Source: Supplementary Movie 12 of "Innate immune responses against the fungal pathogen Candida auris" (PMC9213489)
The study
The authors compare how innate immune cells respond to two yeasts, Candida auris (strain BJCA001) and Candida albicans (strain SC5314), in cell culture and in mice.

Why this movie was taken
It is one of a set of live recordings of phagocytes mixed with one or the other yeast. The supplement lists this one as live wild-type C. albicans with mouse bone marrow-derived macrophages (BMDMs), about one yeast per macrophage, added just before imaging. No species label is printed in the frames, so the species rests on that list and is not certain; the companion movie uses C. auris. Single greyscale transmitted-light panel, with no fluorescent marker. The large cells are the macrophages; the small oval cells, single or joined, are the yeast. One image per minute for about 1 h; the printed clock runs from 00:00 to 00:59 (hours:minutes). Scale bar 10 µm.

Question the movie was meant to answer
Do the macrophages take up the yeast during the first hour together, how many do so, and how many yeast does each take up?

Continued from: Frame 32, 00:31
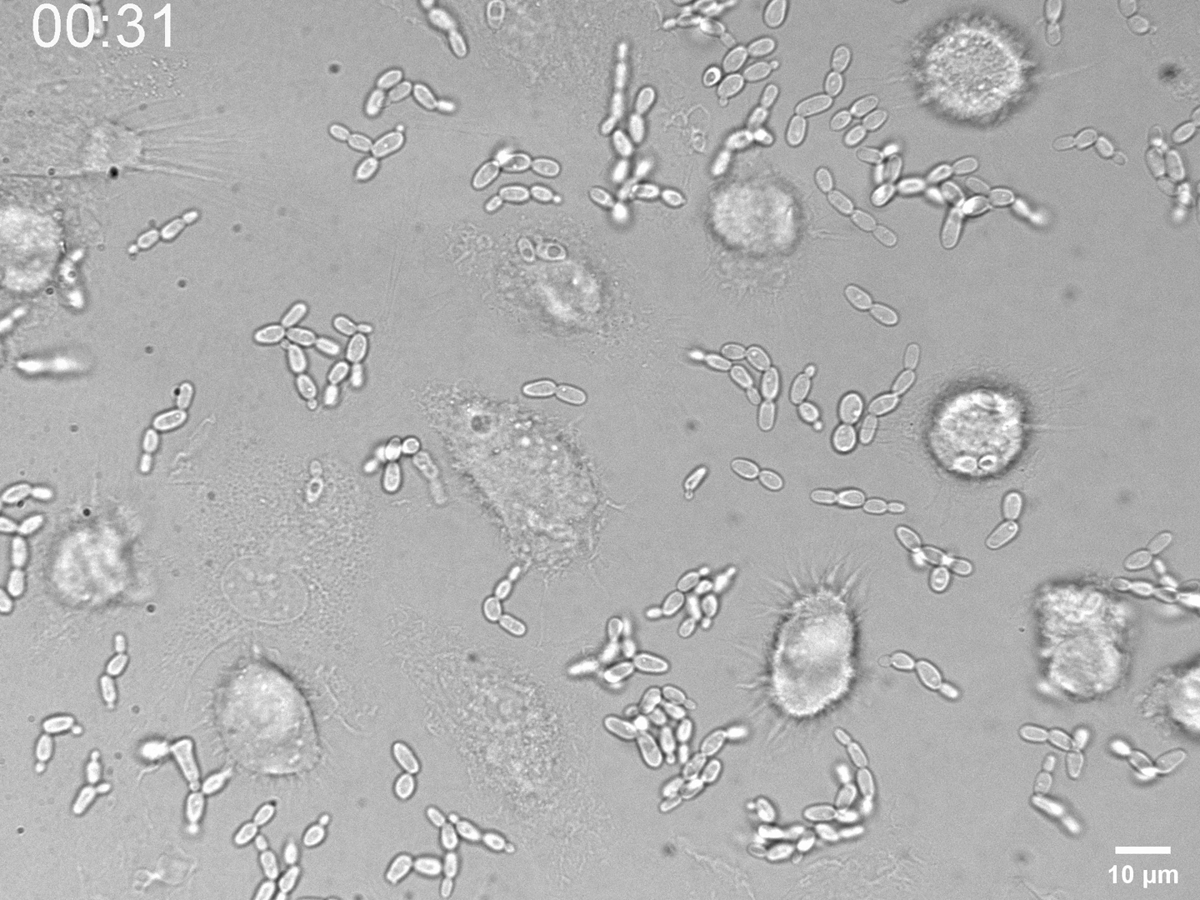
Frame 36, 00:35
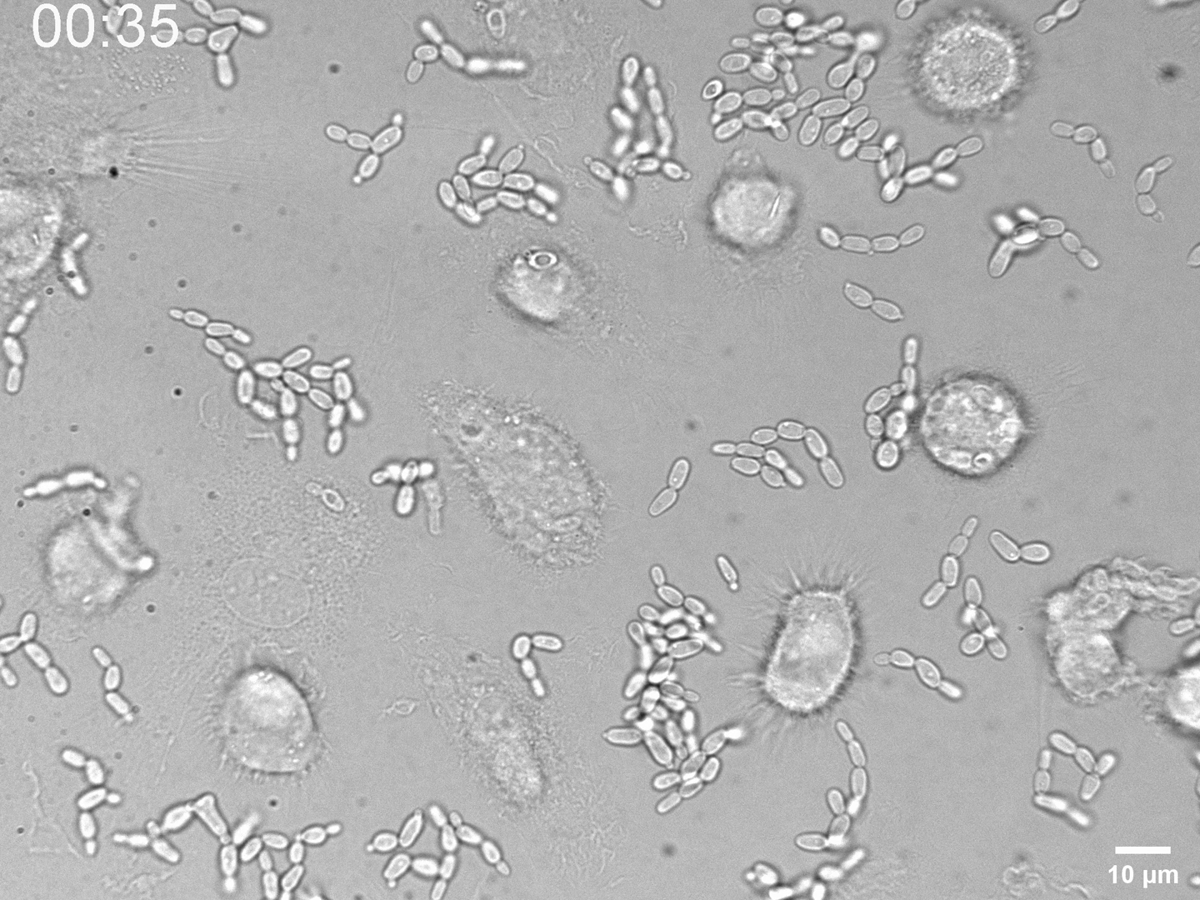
The lower-right macrophage makes the strongest bid for a chain so far. A chain rests against its upper margin through 00:34; by 00:35 the cell has thrown a ruffled sheet roughly 20 µm along that line, and the chain's outlines are no longer distinct there. Such speed fits a burst of actin polymerisation after stable contact, probably a phagocytic cup wrapping the chain lengthwise. Closure is not shown, and the chain could lie beneath the sheet or have moved away.

I correct my 00:31 suggestion about the compact left macrophage: rod-like bodies project from it again by 00:32 and remain across its edge at 00:35, so the chain was not fully engulfed, though it may be held or partly wrapped.

The upper-central macrophage draws in its lamella and rounds up, carrying at least one clear yeast, as expected for internal cargo. The vesicle-rich cell keeps its upper oval and lower pair while new chains drift against its side, still uncaptured.

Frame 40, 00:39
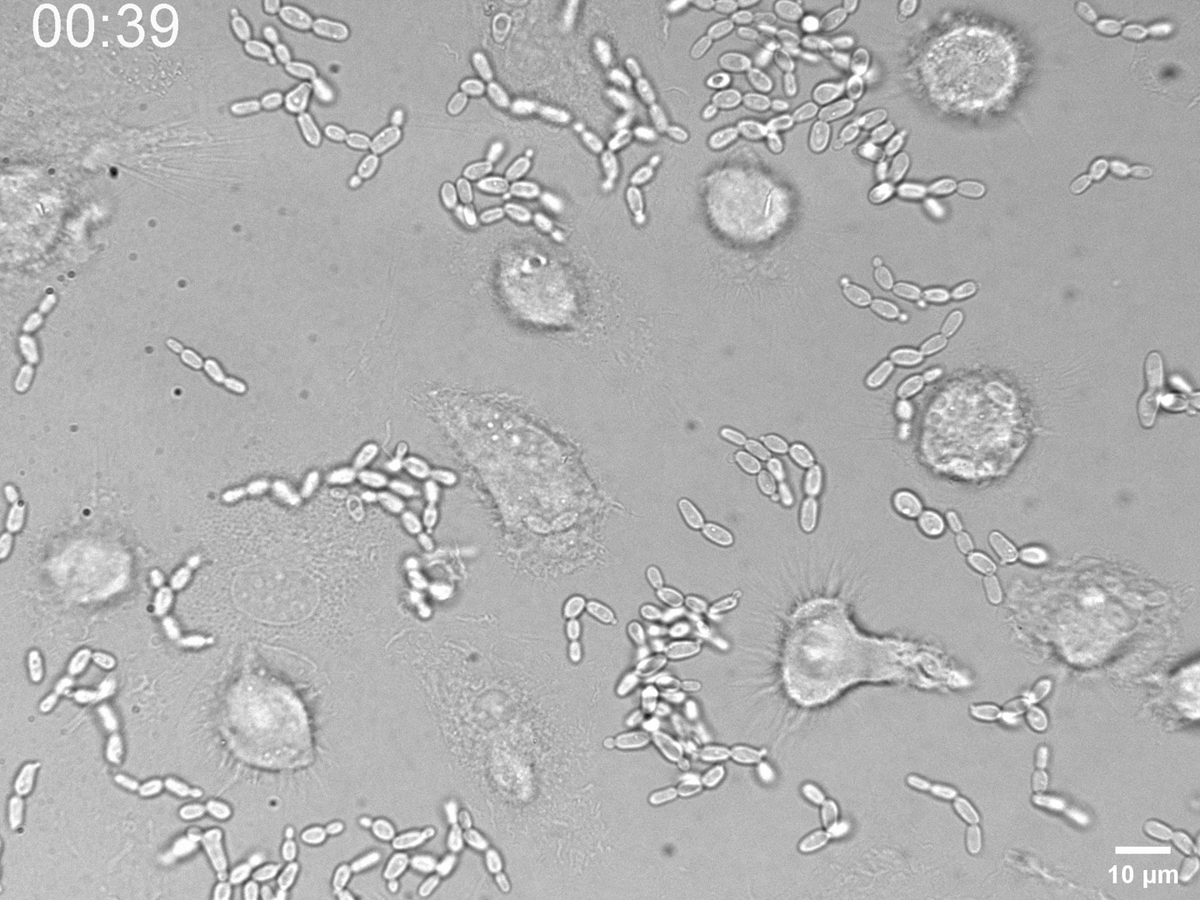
The spiny macrophage, without clear cargo until now, suddenly engulfs or begins to engulf a whole chain. Through 00:37 a four-cell chain lies with one end at its fringe. By 00:38 a ruffled extension covers the nearest cells while the far two stay distinct, and by 00:39 it reaches the length of the chain. This fits receptor-guided actin assembly advancing the membrane cell by cell from the contacted end. Spines persist on the opposite side, so the response is local. Closure is not yet shown.

The lower-right macrophage's ruffled sheet merges into a broad, spread body by 00:37, with several yeast-like ovals within its outline, strengthening the case that it took up its chain; the number is unclear. The compact left macrophage rounds up just as a free branched chain appears beside it at 00:38, so it probably released the chain it had held.

The large central macrophage shows two ovals end to end low in its body at 00:36, 00:37 and 00:39, as expected of a retained pair that moves in and out of focus. The vesicle-rich cell's neighbouring chain remains outside.

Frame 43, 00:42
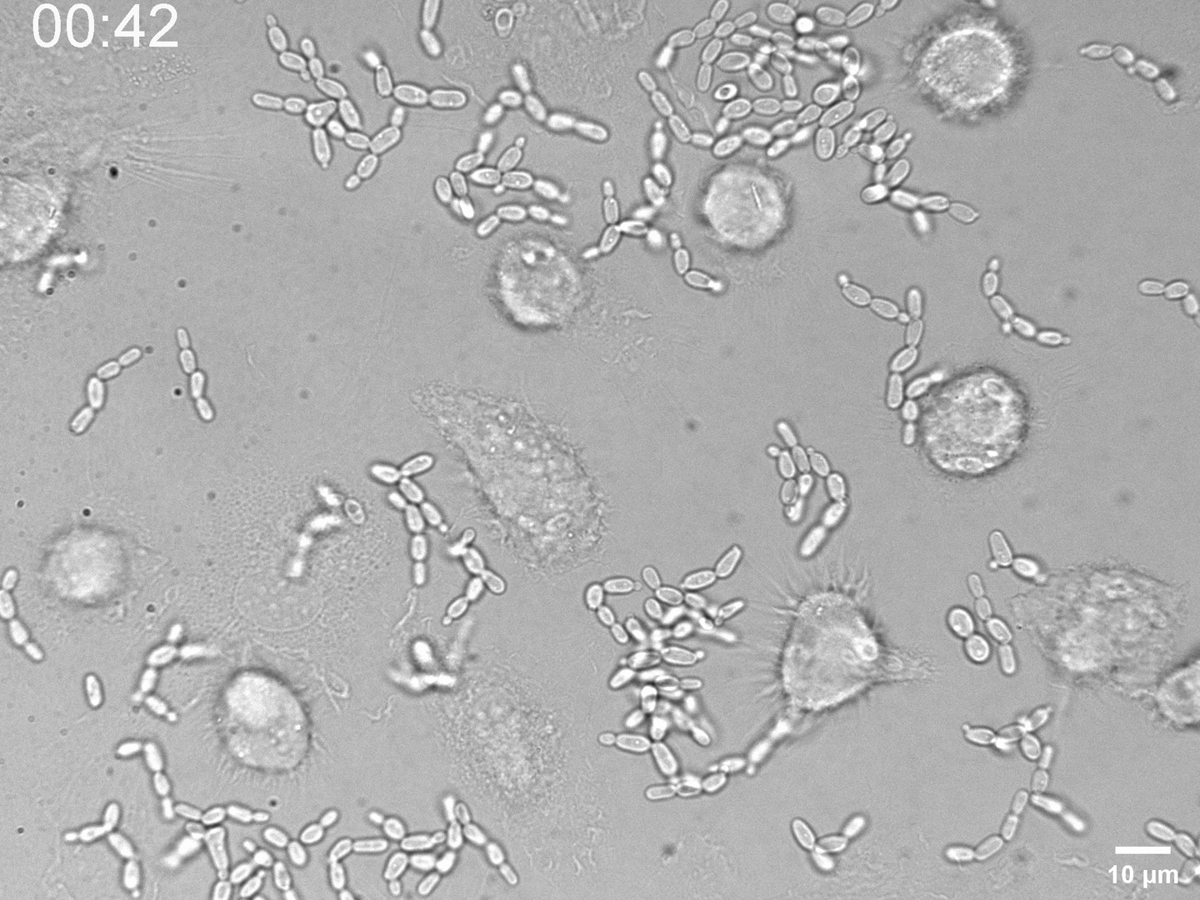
The spiny macrophage now reels in the chain it wrapped, turning a reaching phase into a retrieval phase. Its extension shortens at 00:40, tapers to a thin, frayed tail by 00:41 with two yeast ovals inside its base, and by 00:42 one bright oval has reached the main body while a fainter one trails. The cargo travels roughly 10 µm in three minutes together with the withdrawing membrane. This fits actomyosin contraction and rearward actin flow pulling a largely enclosed chain inward, and it strengthens my 00:39 reading of uptake, though complete closure and all four yeast cannot be verified.

The same cell gains a second contact on its lower side: a chain swings toward its fine fibres, and by 00:42 one end touches the margin. The fibres may have tethered it, but drift could also have delivered it; there is no enclosure yet.

The vesicle-rich macrophage retains upper and lower ovals, while its neighbouring chain stays outside. The lower-right macrophage remains spread, its yeast count still unclear.

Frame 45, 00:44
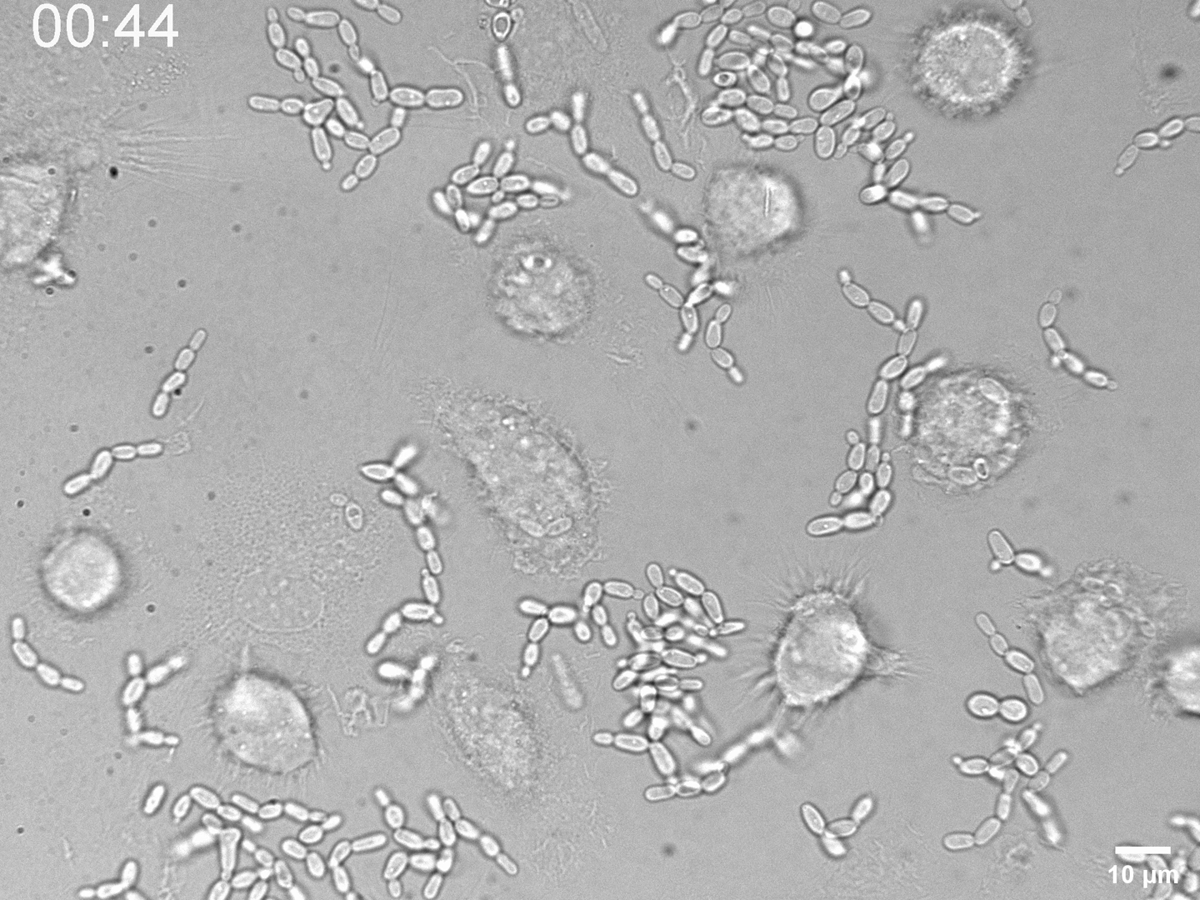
Several macrophages re-extend or reshape their membrane while keeping their cargo, but none completes a new uptake. The vesicle-rich macrophage, compact at 00:42, spreads a thin ruffled margin by 00:43, probably through renewed actin assembly. Its upper oval and lower pair persist: the smaller, bright-rimmed member of the lower pair, in sight since 00:22, sharpens again beside the larger one as the cell flattens. The free yeast that drift beside it are still outside.

The lower-right macrophage gathers its body by 00:44, and elongated yeast-like outlines become clear in the thinner margin it leaves. This supports uptake of more than one yeast, though contact from above or below is not excluded.

The spiny macrophage makes only a passing capture attempt on its second chain: the end that touched it swings out of focus, perhaps still tethered by fine fibres. Its first cargo is less distinct but within the body.

Over the thin lower-left macrophage, a blurred chain leaves while the pair stays, again separating loose contact from retained cargo.

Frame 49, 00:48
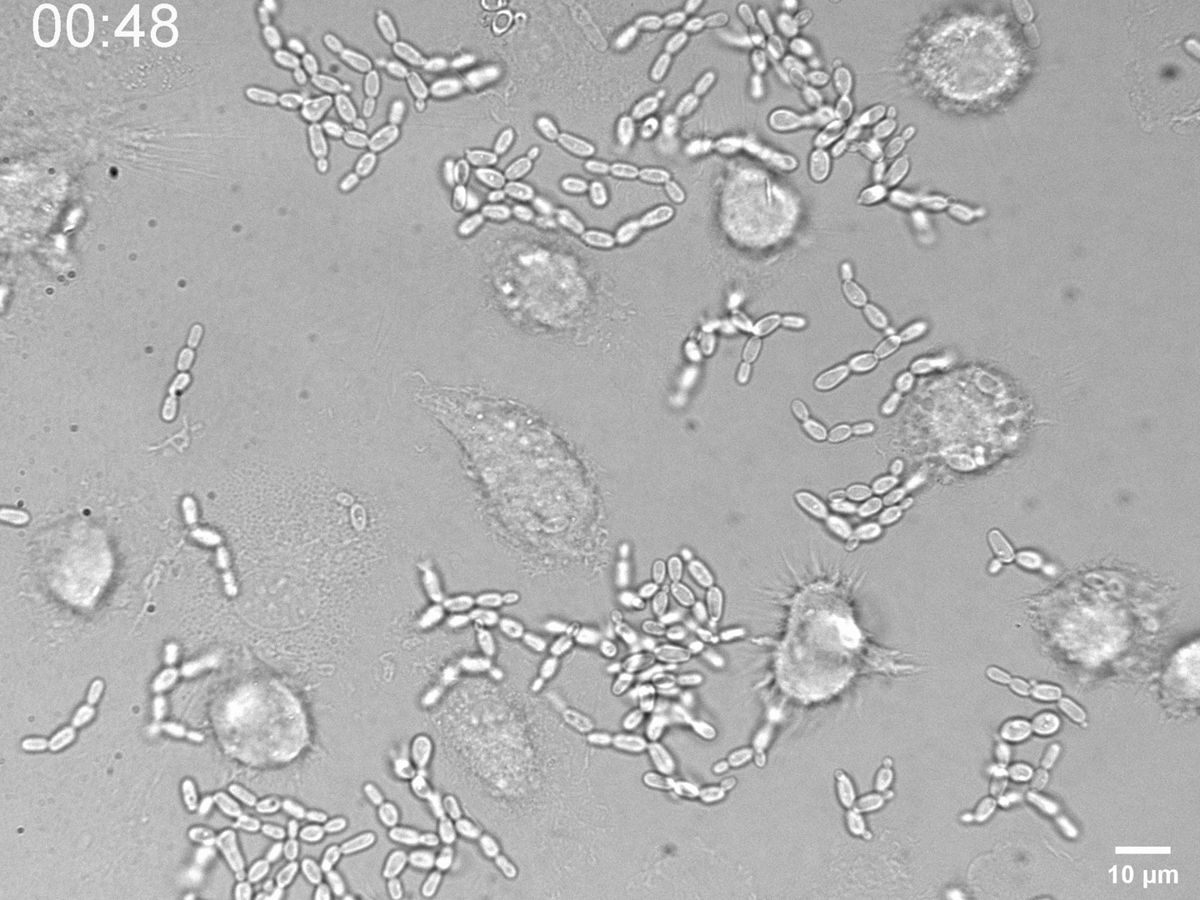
The vesicle-rich macrophage turns from retaining cargo to probing for more. By 00:46 it pushes a ruffled lobe toward the yeast cluster beside it; the cluster then swings round, and by 00:48 its blurred tip meets that margin. Actin-driven ruffling probably prepared the contact, but drift also moved the cluster, and no yeast is enclosed. Dark round vacuoles become clear along the cell's opposite side by 00:47, perhaps macropinosomes formed by ruffling. Its upper and lower ovals persist, as expected of internal cargo.

The spiny macrophage regains its second chain: the end that had swung out of focus now abuts its lower margin, in line with the fine fibres there. This favours tethering, as I suggested at 00:44, and their retraction could be drawing the chain in. A bright oval, probably first cargo, stays in the body near the frayed tail.

The lower-right macrophage keeps its yeast-like outlines, and the thin lower-left one its pair. No new uptake is complete.

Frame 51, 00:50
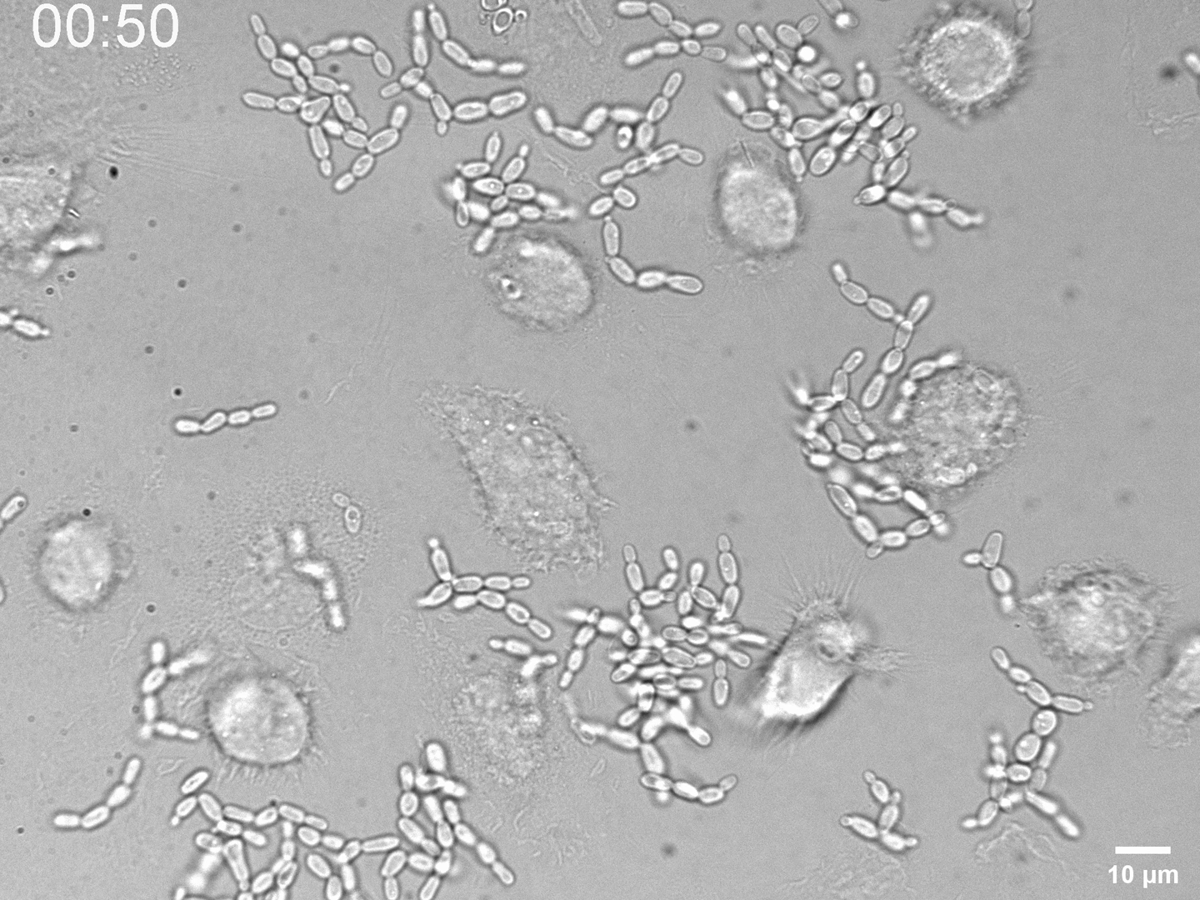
The spiny macrophage now makes its strongest bid for the second chain. At 00:48 the chain hangs from its lower margin; at 00:49 the contact and chain blur, probably as membrane and yeast rise out of focus together, and by 00:50 the cell body has stretched into that space and no separate yeast can be made out within it. This fits a fast actin-driven cup following tethering, as with its first chain, but closure is unproven. The chain could lie above or below the cell, and a two-cell piece that appears beside the large cluster nearby at 00:50 may be part of it that escaped, or may belong to the cluster. A rimmed oval, probably first cargo, remains beside the frayed tail, so a loaded macrophage apparently can feed again.

The vesicle-rich macrophage extends ruffles and fine fibres as several chains converge on its margin. Their tips overlap it, but most of their length stays outside, and drift may have helped deliver them. The lower-right macrophage pulls its edge into a point that meets a short branched chain, probably local adhesion and protrusion, without enclosure. The thin lower-left macrophage keeps its pair.

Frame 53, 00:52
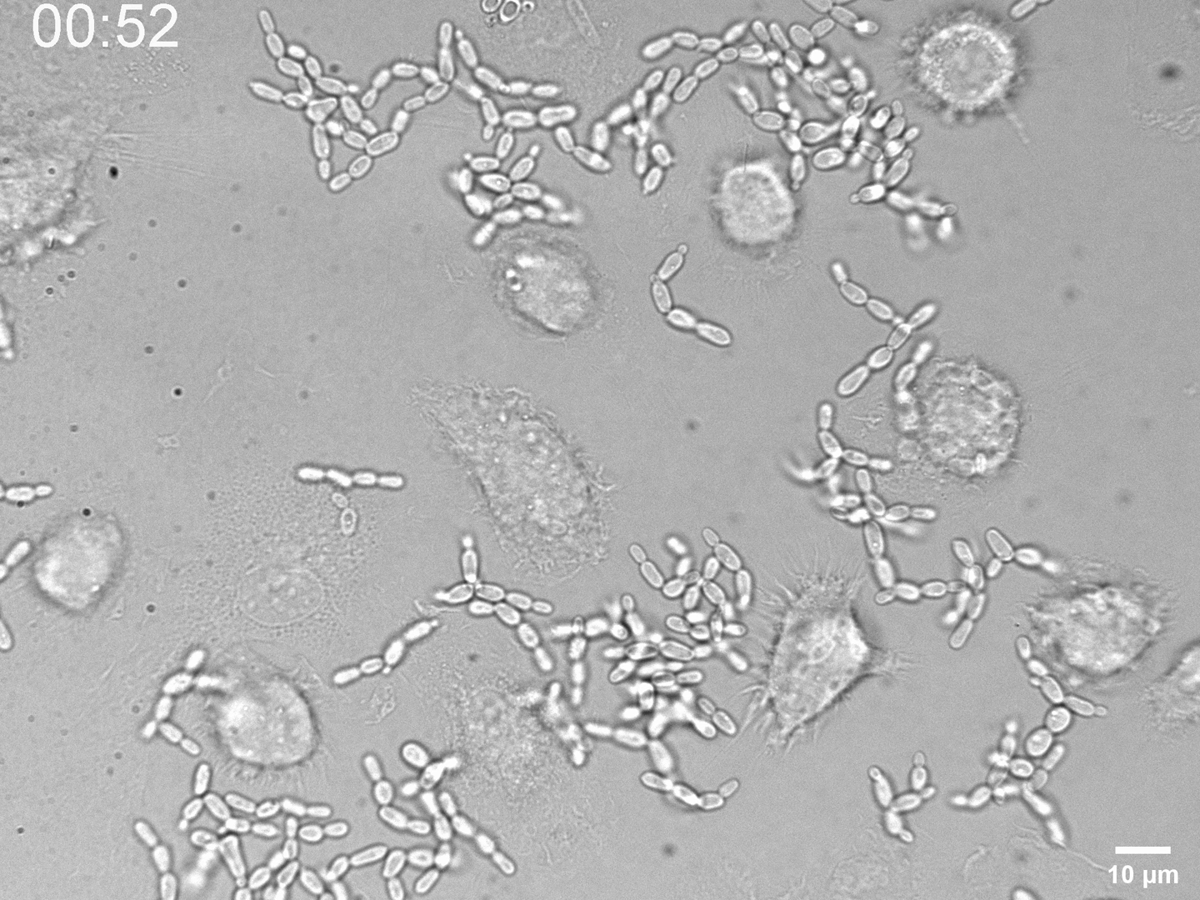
The spiny macrophage now gathers and then respreads, as expected after a phagocytic cup is drawn in. Its stretched body becomes compact by 00:51, leaving frayed fibres at the lower end, and by 00:52 it flattens again. The four-cell chain does not reappear at its margin, and yeast-like ovals show in the thinner body. This strengthens the case that a macrophage already carrying one chain took up at least part of another, although the ovals cannot be assigned to one chain or counted reliably, and a two-cell piece beside the fringe could be an escaped remnant.

The vesicle-rich macrophage loses most of its contacts as the cluster swings away. It withdraws its ruffled lamella, probably by actomyosin contraction, leaving fine fibres, but one chain stays against its upper margin, where the nearest cells blur into the edge by 00:52. That suggests adhesion or early wrapping, with the far end still outside. Its lower cargo persists.

Over the thin lower-left macrophage, another chain departs while the pair stays. The lower-right macrophage's contacts remain unenclosed.

